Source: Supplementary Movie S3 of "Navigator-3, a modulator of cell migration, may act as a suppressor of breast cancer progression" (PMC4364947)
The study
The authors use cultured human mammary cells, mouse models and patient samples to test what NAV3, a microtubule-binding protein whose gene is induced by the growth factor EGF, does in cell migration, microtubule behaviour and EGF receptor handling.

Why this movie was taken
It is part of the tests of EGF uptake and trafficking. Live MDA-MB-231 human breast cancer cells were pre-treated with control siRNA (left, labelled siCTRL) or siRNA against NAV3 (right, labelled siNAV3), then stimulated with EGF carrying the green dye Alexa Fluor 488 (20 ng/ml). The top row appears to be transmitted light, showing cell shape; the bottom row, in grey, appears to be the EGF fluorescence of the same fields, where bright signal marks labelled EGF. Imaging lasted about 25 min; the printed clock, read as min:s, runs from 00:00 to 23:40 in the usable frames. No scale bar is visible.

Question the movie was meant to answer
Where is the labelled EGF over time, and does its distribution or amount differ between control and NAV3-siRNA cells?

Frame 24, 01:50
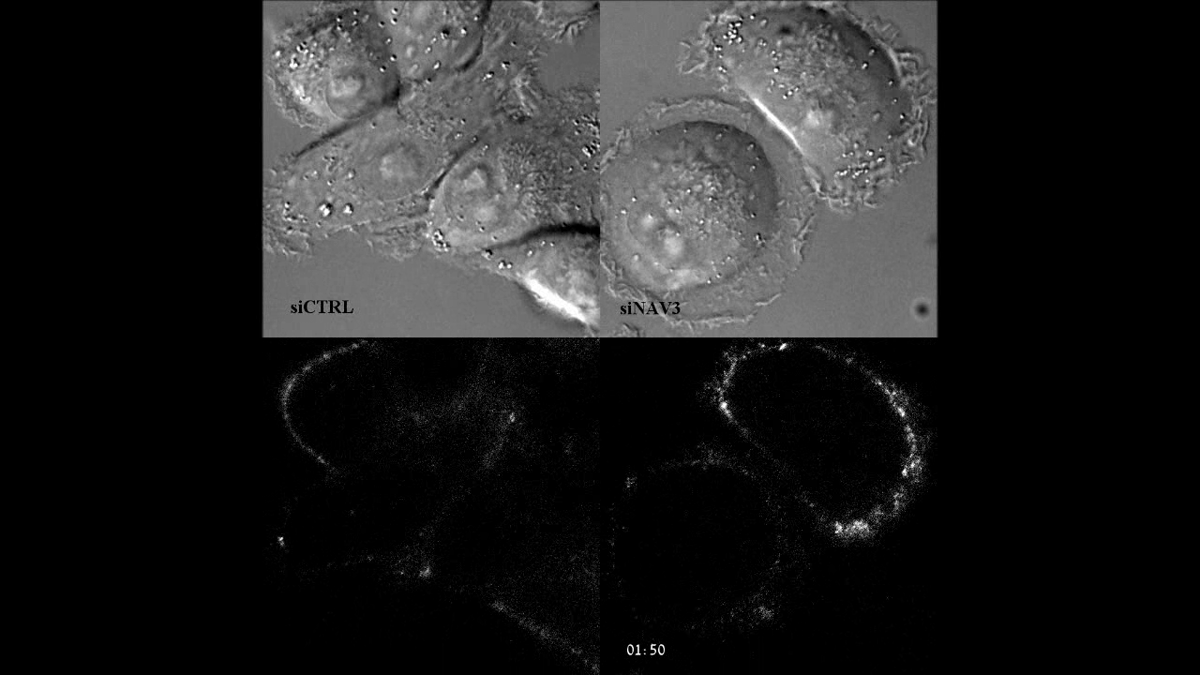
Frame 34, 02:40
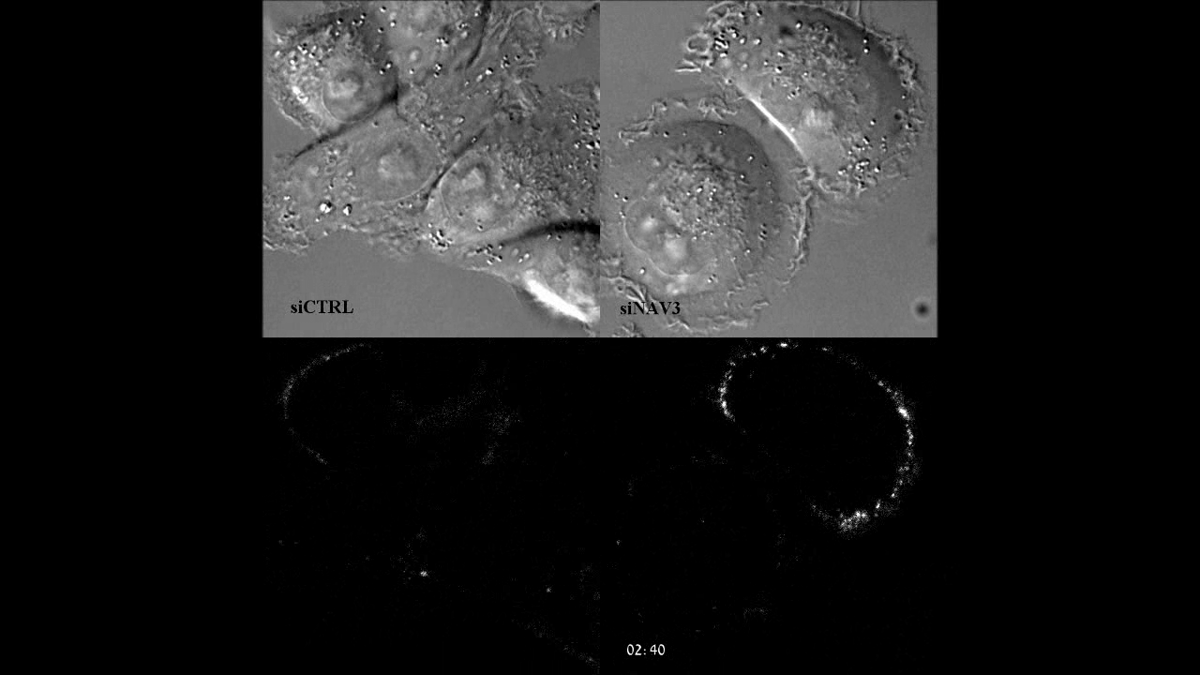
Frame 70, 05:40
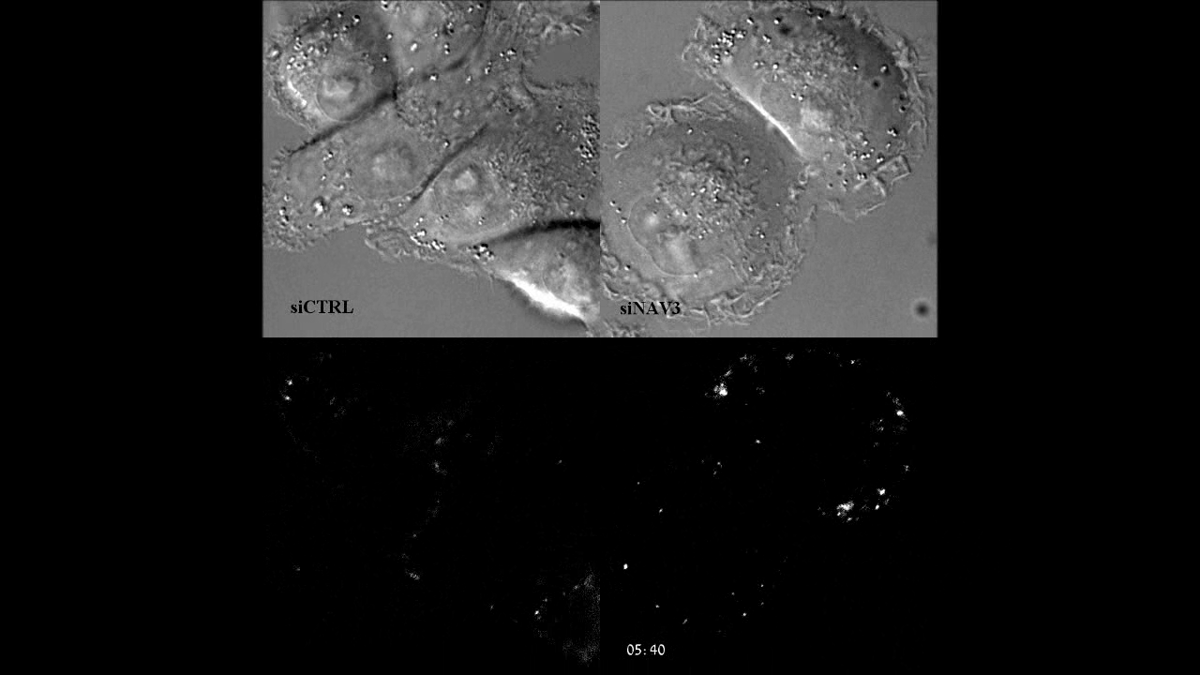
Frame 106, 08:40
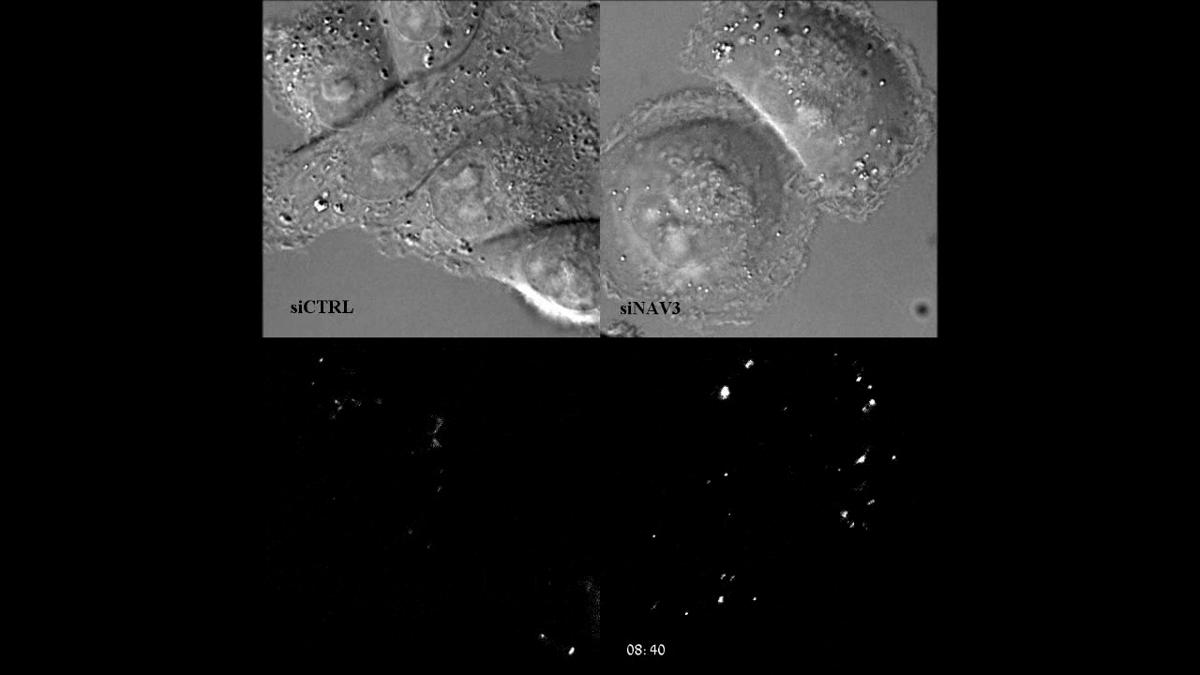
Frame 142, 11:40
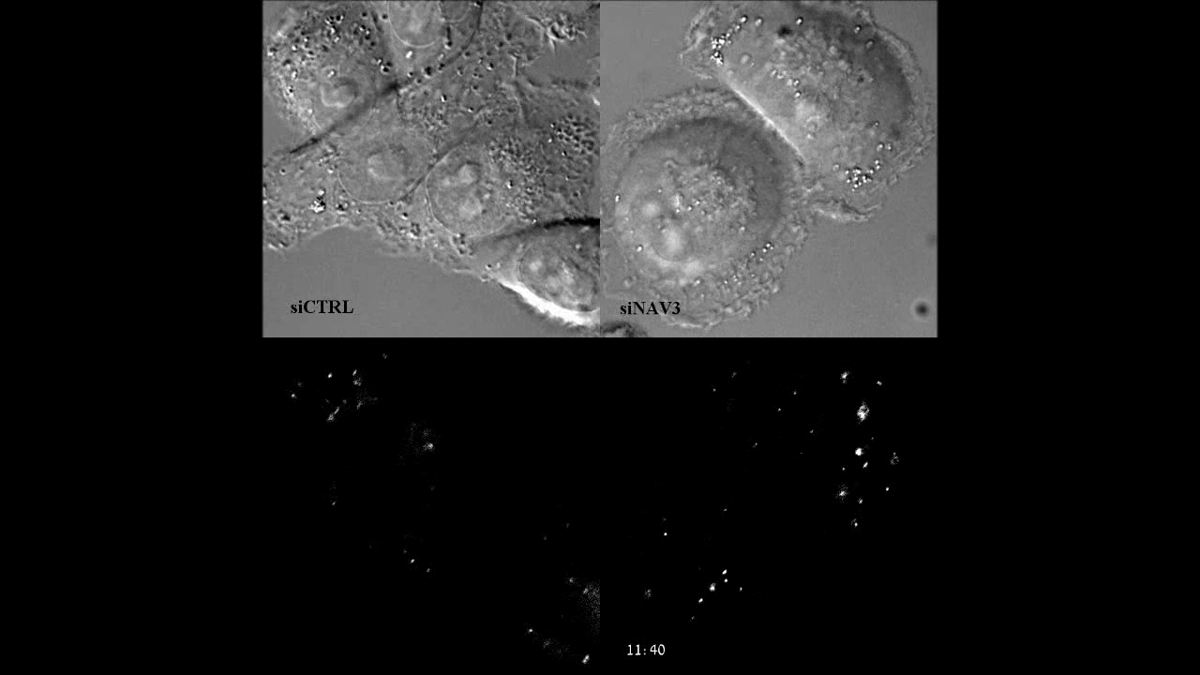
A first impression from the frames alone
Vacuoles arise under ruffles, drift inward and acquire EGF, with an EGF ring at 11:40. In transmitted light, dark round vacuoles appear from about 02:00 and multiply. EGF points touch the leading one from about 04:20, clumps move with vacuoles from about 06:10, and one clump is ring-like around a vacuole at 11:40. Known: EGF can drive ruffle closure into macropinosomes. Inference: part of the EGF may enter by macropinocytosis, or coated-pit endosomes may dock on vacuoles that were initially EGF-poor. The delay between vacuole and EGF favours the second or a mixed route, and this could explain the large carriers in this cell.

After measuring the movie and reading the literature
A ruffle-born bubble later meets EGF endosomes
In one cell, one bubble that appears beneath EGF-stimulated ruffles shows little EGF at first, drifts inward, and from about two and a half minutes later has bright EGF spots beside or over it; whether they physically join is untested, and the reported EGF ring does not surround it.

The decisive tests are missing: there is no fluid marker, no depth and no endosome label, so neither macropinocytosis nor contact can be shown. The one population test available went against a general rule. What follows concerns one vacuole, the only one followed individually, in one of two siNAV3 cells, and it was selected because EGF had been noticed on it.

EGF makes cells ruffle and gulp fluid, and it also enters in small receptor-bearing vesicles. At 02:00 a round dark body appears just inside the ruffles of the upper siNAV3 cell. Its early shading is mostly opposite to that of nearby droplets, as expected of watery contents, and it moves about nine micrometres in ten minutes. A macropinosome is the natural inference.

For the first 140 s it is much dimmer in EGF than adjacent membrane in the same images (4.5 against 25 on average), a comparison that survives the changing display scale. It is not clean, however: at two of those times EGF lies as close as at the later 'contact'. From 04:20 a separate spot sits beside it, and in all four later blocks the EGF around it exceeds 20 rotated copies of its track.

Much speaks for caution. Shifting time separates true from false pairing only between 04:20 and 06:10; co-movement weakens between 07:00 and 09:50; the track may switch bodies near 06:10. Other vacuoles in the cell are no closer to EGF after 04:20 than bright droplets are. Docking or clustering of separately formed EGF endosomes is my best account at about even odds; crowding comes next, then EGF in the vacuole's own membrane.

Parts of the first reading fail. The 11:40 ring is in the pixels, but in one image and about 8 pixels off the vacuole, with a channel offset near 2; clustered endosomes are likelier. The dark-body count rises only modestly and then falls, and dark bodies are more numerous in control cells and the lower siNAV3 cell, so no NAV3 link can be drawn. Neither other movie carries EGF.

Fig 5 shows only 2 and 25 min, and the searched text and review file do not mention vacuoles. The nearest opened paper reports EGF vesicles fusing with pre-existing EEA1 endosomes; EGF-driven macropinosomes are established, and NAV1 supports them. What remains new is a single, unlabelled example in which the partner appears to be ruffle-born.

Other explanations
1. Crowding: V and EGF endosomes share the peripheral cytoplasm and inward flow without contact (about 25%). For: droplets are as near to EGF as vacuoles, other vacuoles show no lasting association, time shifts fail after 05:50+. Against: V exceeds all rotations in summed EGF.
2. EGF enters in the vacuole's own membrane and becomes visible as it concentrates (about 15%). For: the display is rescaled (cell-free background 16 to 0, 99.9th percentile about 180-255), and the rim is not zero at frames 26 and 42. Against: membrane in the same images is brighter, 5.6-fold on the means but only 2-fold at frame 42; focal plane unknown.
3. Not a vacuole but an out-of-focus droplet, or a track that switches between bodies (about 10%). For: focus changes, mixed shading after frame 56, the jump at frame 76. Against: opposite shading in the same early images.
Separately: the ring as an EGF coat around V is unlikely (about 10%); the channels may have been taken in sequence, so some displacement is possible. A NAV3 effect is untestable: one field per condition, and dark-body counts are higher in the control cells (8.4 to 20.5, several cells) and in the lower siNAV3 cell (4.4 to 7.6) than in this cell.

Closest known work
Nearest opened: PMC7194439: newly formed EGF/EGFR vesicles fuse directly with pre-existing EEA1 vesicles into hybrids with separate domains. Same: EGF carriers meet a compartment that did not carry EGF. Differs: HeLa, EEA1 endosomes, labelled fusion. Left as new: only that the partner here seems to be a vacuole born at a ruffle, in one unlabelled example.
PMC2966440 (opened): EGF for 5 min doubles macropinosome number; Rab5 and Rabankyrin-5 early on macropinosomes. Differs: dextran, EGF not followed.
PMC8236918 (opened): ruffles fold into vesicles about 1 um in diameter that then gain RAB5A; integrin cargo.
PMC12017258 (opened): NAV1 knockdown impairs EGF-induced macropinocytosis in keratinocytes. Differs: NAV1, dextran, occludin.
PMC9877351 (opened): review; passages read attribute macropinocytosis to Nav1.
Not opened, search listing only: PMC9012786, PMC8325962. The searches cover openly licensed titles and abstracts only.

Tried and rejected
Automatic dark-body counts: V detected in only 64% of frames; focus and ruffles confound. First detector mostly missed V. Fixed-diagonal shading fails after about frame 56. Time-shift null works only for frames 54-76. Channel-shift scan does not explain the ring. Repeat frames and display scaling checked. Withdrawn from my first version: that V was EGF-free throughout the early phase, that membrane was '5-15 times' brighter, and that the lower siNAV3 cell lacks a comparable vacuole (by eye in nine frames only; the detector counts more dark bodies there). The docking estimate was lowered from 70% to 50%.

